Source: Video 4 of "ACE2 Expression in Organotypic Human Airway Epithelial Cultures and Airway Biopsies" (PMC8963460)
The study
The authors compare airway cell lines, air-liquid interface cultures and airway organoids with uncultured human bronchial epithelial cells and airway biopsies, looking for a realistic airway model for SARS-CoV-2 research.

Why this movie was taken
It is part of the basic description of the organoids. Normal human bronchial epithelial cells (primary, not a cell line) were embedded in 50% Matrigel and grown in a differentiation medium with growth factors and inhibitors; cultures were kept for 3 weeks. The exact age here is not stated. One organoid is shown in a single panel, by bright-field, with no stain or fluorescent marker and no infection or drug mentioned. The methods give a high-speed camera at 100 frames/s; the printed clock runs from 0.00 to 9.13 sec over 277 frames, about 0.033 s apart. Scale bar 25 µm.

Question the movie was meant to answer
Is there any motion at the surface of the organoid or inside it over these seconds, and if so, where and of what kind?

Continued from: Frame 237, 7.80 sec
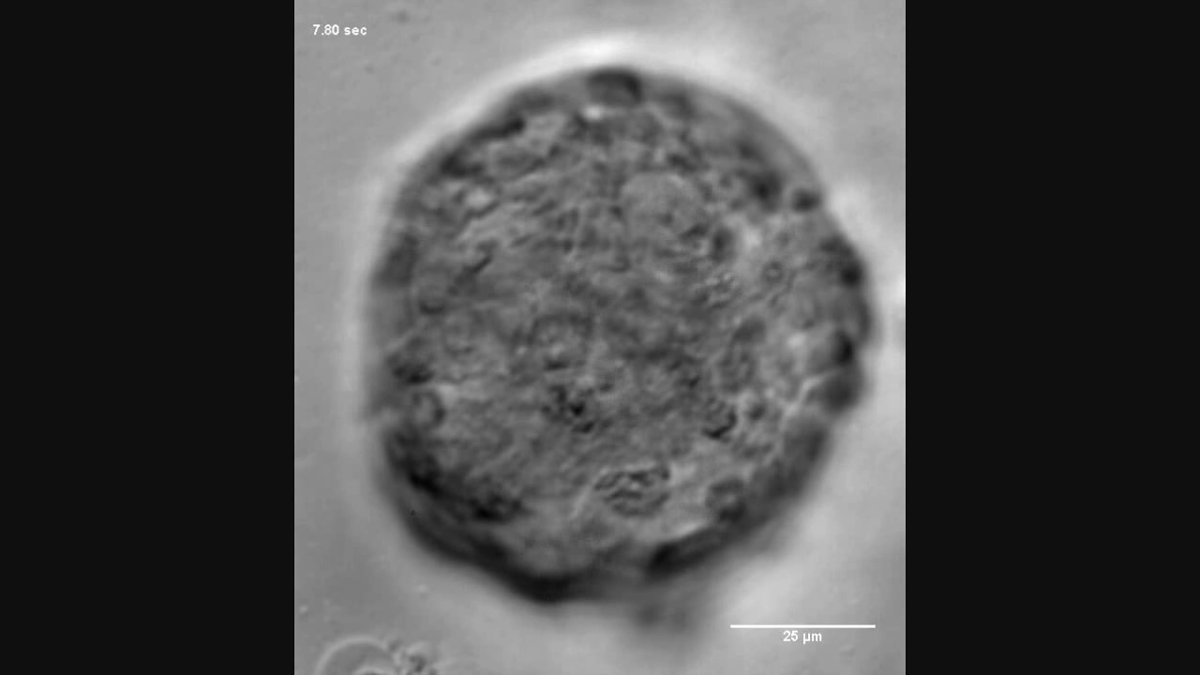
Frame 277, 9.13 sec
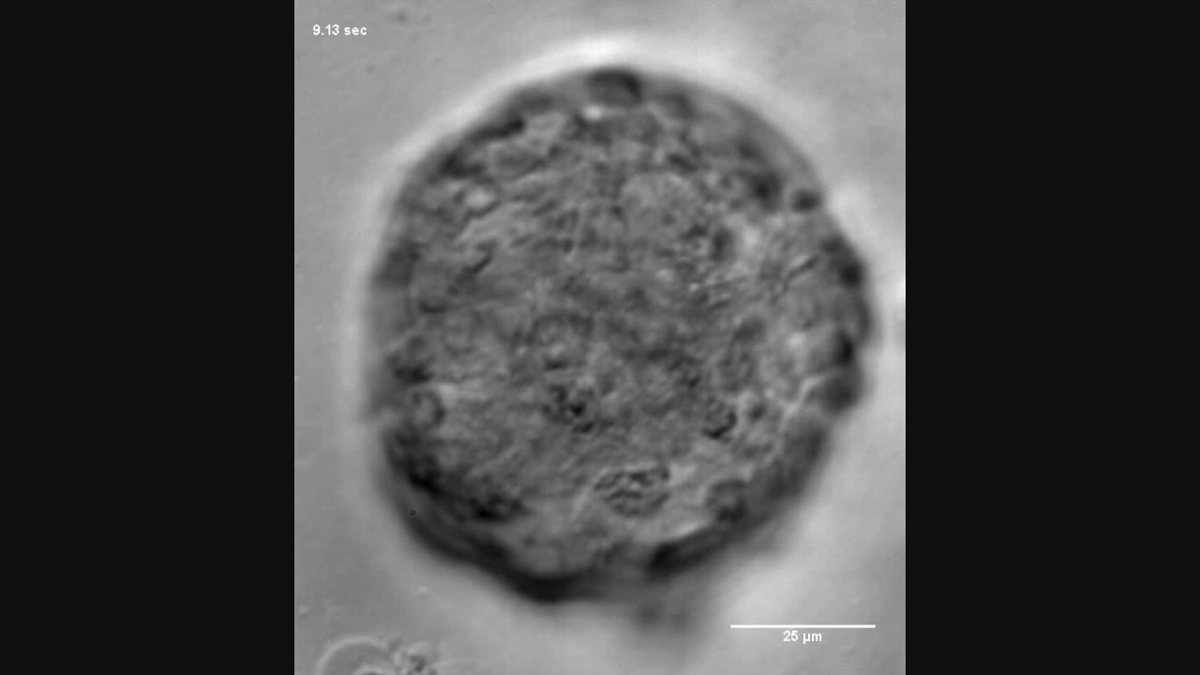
The cilia-like structures are still beating in all the active patches as the recording ends. In the streak patch inward of the lobed rim, bright streaks are distinct at 8.90–8.93 sec, fade by about 8.96 sec and return by 9.03–9.06 sec; its average pace in this interval is about 5 per second. Dark lines again radiate in the neighbouring patch, and by 9.13 sec slanted lines have reformed nearer the rim, at an average of about 3.4 per second. Two adjoining tufts with different rhythms explain why the combined pattern looks irregular.

The ring of 7.80 sec has gone, but a fainter ring-like form at about 9.00 sec in the same place makes passing debris less likely and suits a ciliary tuft seen nearly end-on.

The rim cells and granular bodies have ended where they began, so the beating has produced no visible bulk transport. Scattered multiciliated cells are the likeliest source; whether they stand on the outer face seen from above or below, or line cavities within, remains open, and moving tethered mucus cannot be excluded without a ciliary marker. The blurred lower edge flickers at about 6.6 per second to the end, probably from cilia on the outer surface out of focus.

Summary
Primary bronchial epithelial cells have built a compact organoid, about 90 µm across, in Matrigel, and thin structures in at least eight separate patches keep beating throughout the 9 seconds while the cells between them stay in place. The patches lie just within the lobed rim and inward of it, near the centre, inside the lower rim and on the side opposite the lobes. Most repeat at about 3.5–5 per second, each at its own rate; the one just inside the lower rim completes about 41 cycles, or 4.5 per second. The two on the side opposite the lobes are too irregular to time. Multiciliated cells are the likeliest source, and the authors' caption calls this beating cilia; axonemal dynein, supplied with ATP, would power the strokes. The edge is blurred and the centre crisp, and sister organoids of this study carry cilia on their outer face, so many of these patches are probably outer cilia seen face-on, though cilia lining small cavities cannot be excluded.

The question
Yes, there is motion: rapid, local and repeated. Within the outline it shows best as the loss and return of the line at 1.62–1.79 sec, the round at 5.99–6.23 sec and the regular band at the lower patch across the whole recording. The outer edge is not quiet: part of the lower edge flickers at about 6.6 per second and part of the lower lobed-side edge at about 4.4, with the signal reaching slightly beyond the dark outline, probably from cilia beating out of focus. Other stretches of edge stay still. The organoid does not rotate, and its granular bodies move less than 0.02 µm overall, so no bulk transport is visible. The movie answers clearly that motion occurs and where it appears in projection, but not at what depth. Cilia fit best as the moving structures, yet tethered mucus may add to the pattern.

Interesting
First, neighbouring patches keep different time: the line just within the lobed rim repeats about 3.6 times per second and the streaks about 15 µm inward about 5.1, with no fixed relation between them. Separate ciliated cells are probably beating independently, which makes the lobed area look irregular. All these rates are below the 9.4 per second reported in other bronchial organoids [PMC11806626]; cooling is one possible cause, untested here. Recording at a known temperature would tell.

Second, the lower patch weakens to about half at 3.5–4.0 sec, then resumes at a similar rate while other patches continue. The cilia might have paused or lost coordination, or moved out of focus. The weakening is clear, the cause open. Imaging several depths together with calcium, which modulates ciliary beating in other airway preparations, would help.

Third, which way the cilia face matters for infection studies, because outward cilia would meet a virus added to the medium and inward ones would not. A focus series through the organoid, with a live ciliary label and tracer beads in the medium, would settle polarity and show whether the strokes drive flow.

